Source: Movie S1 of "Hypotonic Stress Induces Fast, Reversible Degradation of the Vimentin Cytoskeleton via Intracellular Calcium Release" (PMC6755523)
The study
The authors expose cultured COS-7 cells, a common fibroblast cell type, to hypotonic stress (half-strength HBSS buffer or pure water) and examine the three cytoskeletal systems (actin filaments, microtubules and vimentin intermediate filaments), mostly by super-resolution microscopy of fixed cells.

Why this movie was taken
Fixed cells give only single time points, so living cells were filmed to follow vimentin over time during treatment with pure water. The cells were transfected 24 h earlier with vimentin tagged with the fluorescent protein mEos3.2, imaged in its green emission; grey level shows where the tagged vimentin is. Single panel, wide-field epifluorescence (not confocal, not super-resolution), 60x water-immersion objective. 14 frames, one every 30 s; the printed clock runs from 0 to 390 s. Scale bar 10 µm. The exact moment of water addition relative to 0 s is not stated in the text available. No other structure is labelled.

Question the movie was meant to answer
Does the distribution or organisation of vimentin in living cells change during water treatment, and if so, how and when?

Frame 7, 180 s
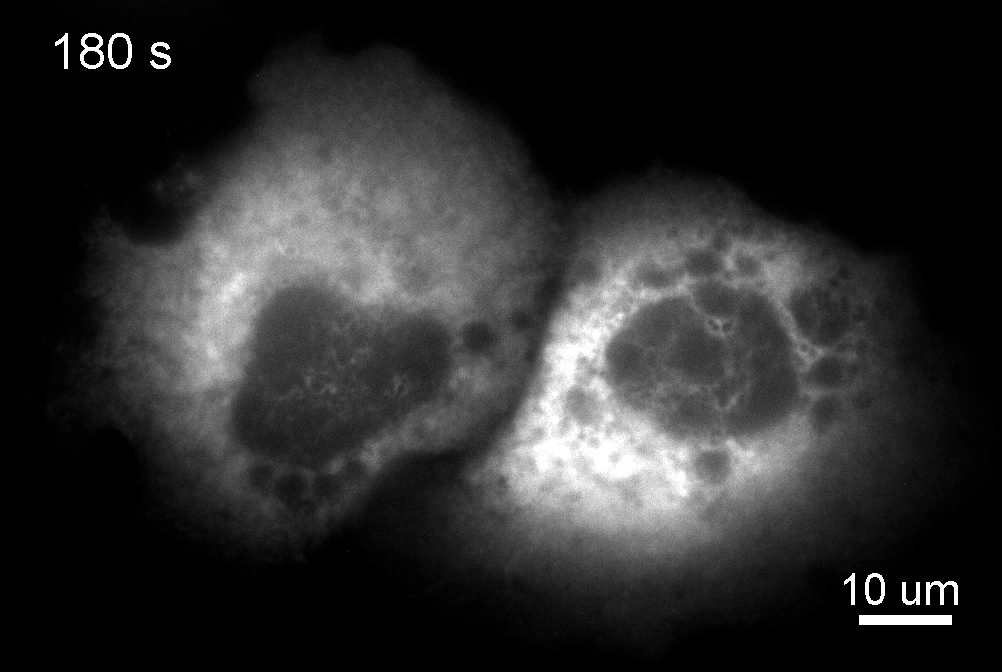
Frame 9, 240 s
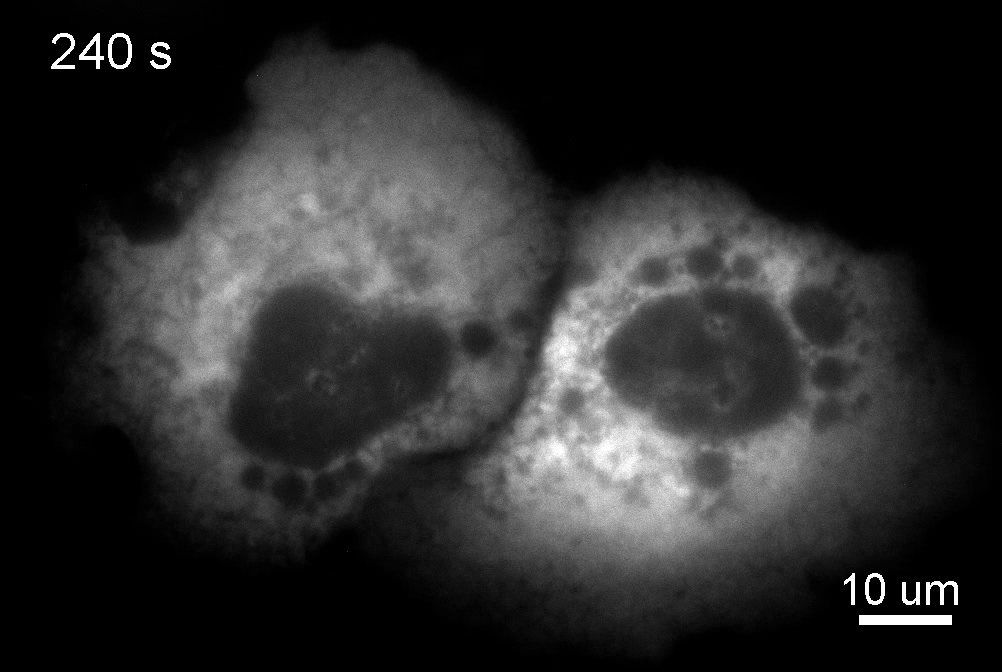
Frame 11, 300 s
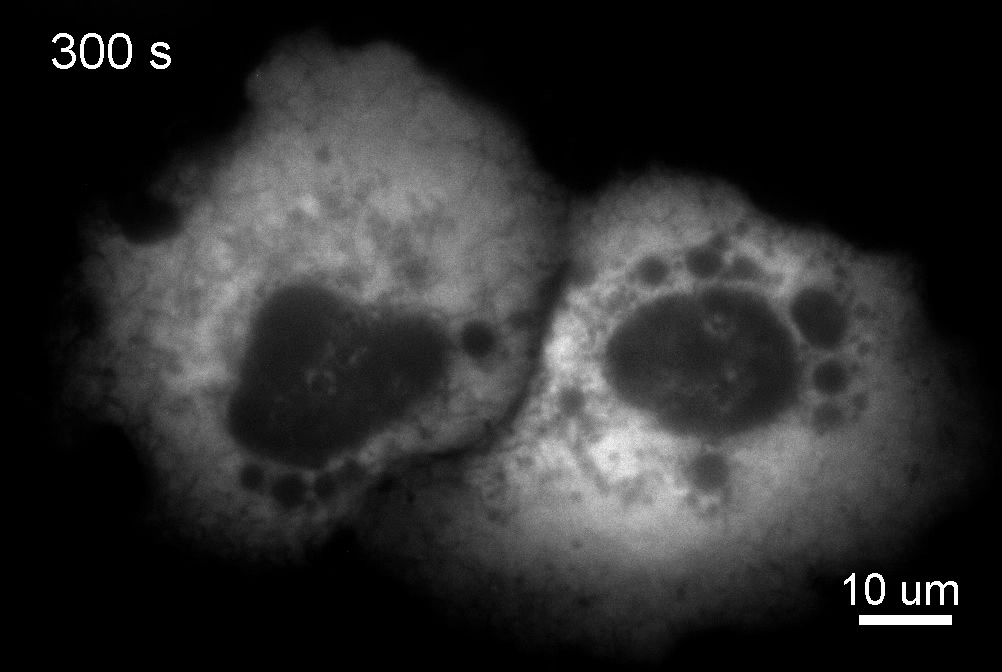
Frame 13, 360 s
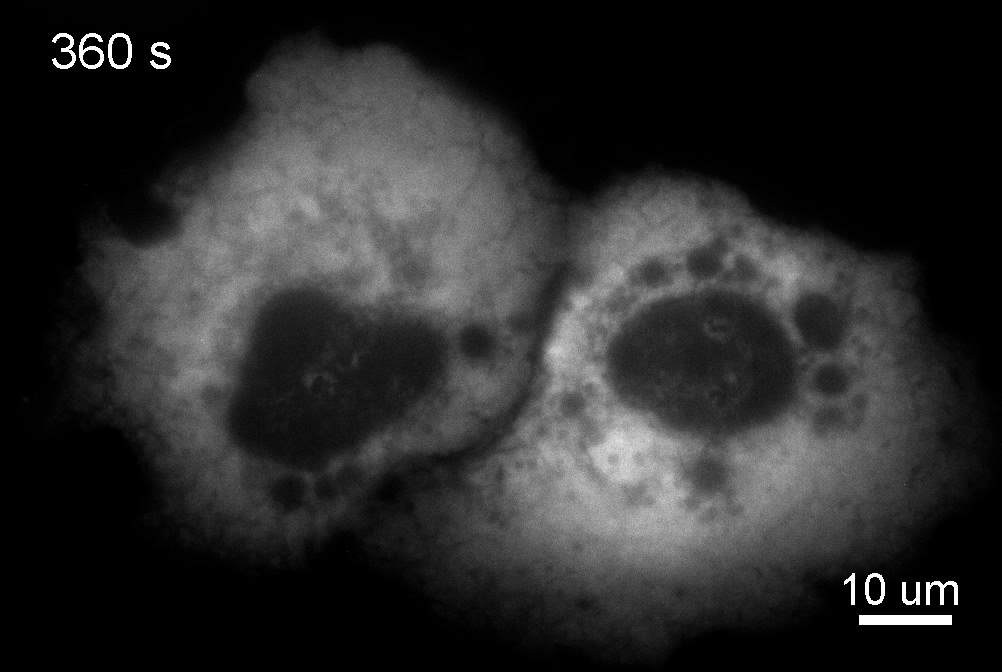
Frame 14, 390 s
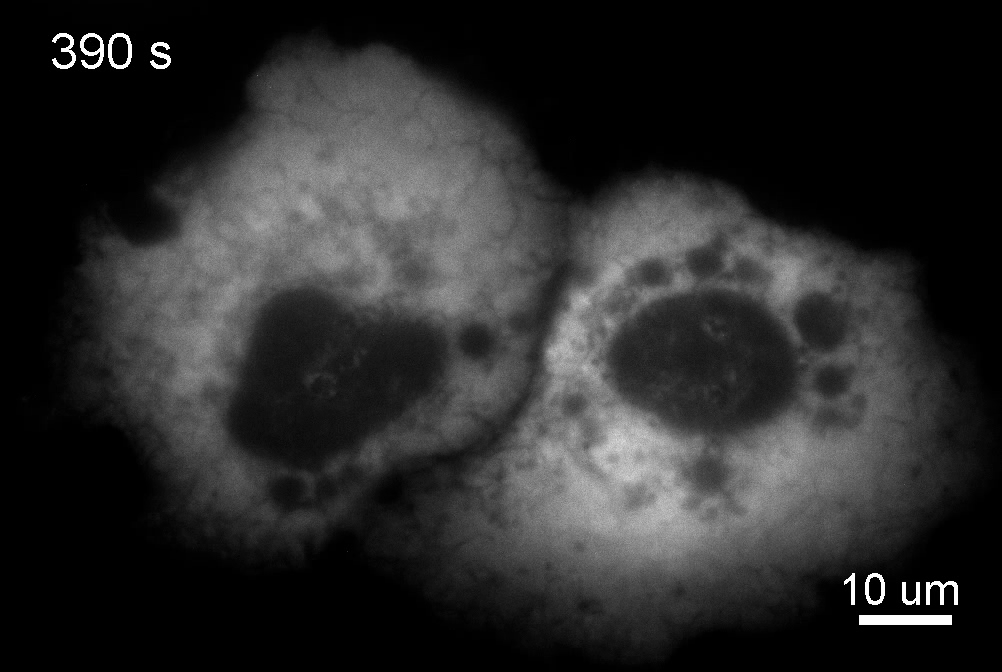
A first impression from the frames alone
The released vimentin evens out over minutes, slow for freely diffusing small oligomers. Seen: most filaments are gone by 150-180 s, yet the contrast between the perinuclear zone and outer cytoplasm keeps falling until 390 s. Established: soluble complexes of a few hundred kDa usually cross about 10 µm of cytoplasm in seconds to tens of seconds, and dilution should lower crowding further. Inference: much of the material may be large or transiently bound, it may leak from an unresolved reservoir, or organelles may hinder it. A fixed thickness gradient explains a constant gradient but not one that keeps falling, unless cell height is also changing.

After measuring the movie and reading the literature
Dissolved vimentin takes minutes to even out
In two water-treated cells, the glow left around the nucleus after vimentin filaments dissolve keeps spreading outwards for over three minutes, more slowly than small pieces should drift, probably because some material is released late or because the cells are still changing shape; this movie cannot tell which.

What the movie cannot do comes first. It has no marker of cell volume and no photoconversion, so the cause of the slow evening-out cannot be tested.

The observation itself is sound in 2 of 2 cells. Water dissolves most vimentin filaments into a haze by 150-180 s. The right cell's perinuclear core is then 4.9 times brighter than its mid-cytoplasm and ends, at 390 s, 1.4 times brighter; the left cell's core falls from 4.6 to 0.96 times its upper part. Each cell keeps its total signal within 4%, so material is redistributed. Clipping matters up to 150 s, little afterwards. Evening-out is not uniform: one left margin patch hardly changes.

The first reader's comparison with free diffusion also holds, with caveats. Taking the final image as the thickness map, pieces at 7 µm²/s would leave under 10% of the 180 s imbalance after 30 s, while about 70% remains in both cells.

The step from there to large or sticky pieces is weak. A single slow diffusion coefficient fits worse (R² 0.87-0.88) than slow release feeding mobile pieces (0.94-0.96), from clipped or unclipped starting frames. Some timing data do favour slow transport: the farthest zone brightens late in both cells, and in the right cell half-filling is later with distance. Release combined with 2 µm²/s is nearly as good as with 7, so the movie does not fix mobility.

Nor do the fits show release. A one-parameter change of cell thickness with instant mixing fits as well (0.947 and 0.949), and synthetic thickness change passes as release. Continuing shape change is likely: vacuoles grow, and the paper's DIC images of other water-treated cells still change between 180 and 300 s. I hold release and geometry about equal.

The source paper prints these frames in Figure S3 but says only that integrity is lost within about 180 s. Its fixed-cell figures show puncta without filaments at 5 min. The nearest paper, from the same laboratory, tracked single molecules of tagged vimentin in water-treated COS-7 cells: 6-8 µm²/s, about ten subunits on average. That was at 5-22 min, so a transient slower population at 3-4 min is not excluded. A fibroblast study found cleaved vimentin mostly insoluble, which makes a lingering store plausible.

What is left as new is an undescribed tail of roughly 75-80 s in two cells, with two ordinary explanations. An inert co-expressed marker, or photoconverting a perinuclear spot at 3 min, would decide.

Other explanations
1. Large or sticky pieces (D about 0.5-1), about 15%. For: D = 0.9 gives R² about 0.87 in 2 of 2 cells; in the right cell half-fill is later farther from the core (168 to 206 s over 10-35 µm), and in both cells the 35-40 µm zone starts late (150-154 s against 121-137 s nearer). Against: wrong time course (0.51 of the gap left at 30 s against 0.69-0.73); fitted D is not steady between intervals (left 0.5 to 0.3; right 0.3 to 1.2); the left cell shows no clear order with distance; published D 6-8; STORM puncta without fragments at 5 min (fixed cells). A mixture of release and D = 2 is not excluded.
2. Organelle hindrance as main brake, about 5%. Vacuoles and mottled shadows are present. Single-molecule steps of 1 ms would miss long-range hindrance, but about an 8-fold slowing is needed. Untested.
3. Fixed thickness gradient alone: rejected, since it cannot change the ratios.
4. Bleaching, clipping, drift or focus alone, under 5%: total kept, trend persists in unclipped frames and both cells. Focus was not measured independently.

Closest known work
PMC11257561 (opened; same laboratory, 2024 preprint) is the nearest. Same: COS-7, vimentin-mEos3.2, water, live; disassembly in about 2 min; D 6-8 µm²/s, about 10 subunits. Differs: D taken at 5-22 min; the cell shown is called fully dispersed by 3 min, with no slow tail described; mechanism given is low ionic strength, not calpain. In PtK2 cells it reports fully diffusive vimentin by 4 min, with cell swelling shifting structures. Left as new: only the unquantified-until-now slow tail after filament loss, in 2 cells.
PMC6755523 (opened): source paper; shows the frames, no kinetics.
PMC9664965 (opened at search-word passages): water-treated patient fibroblasts, cleaved vimentin mostly detergent-insoluble over 0-8 min, aggregates resistant. Makes a lingering insoluble pool plausible in other cells.
Not opened: PMC3158749, PMC9674981.

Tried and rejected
Release versus thickness change: cannot be separated; real fits tie and synthetic thickness data pass as release. This withdraws the claim that the release fit itself favours late release.
Timing by distance: mixed. Near-synchronous start over 10-35 µm in the right cell and 15-35 µm in the left, but a late 35-40 µm zone in both; 30 s sampling, and local filaments also dissolve. Not used as support.
Scale-by-scale texture: fine mottling follows organelle shadows and keeps its amplitude; not a valid test.
Bright-cloud contrast: nearby ratios 1.0-1.5, no common trend.
Two-component decomposition: does not separate models.
Automatic nuclear area: left segmentation failed, not used.
End-state extrapolation by 10-25%: release at D = 7 stays 0.94-0.96, pure diffusion worsens to 0.77-0.85.

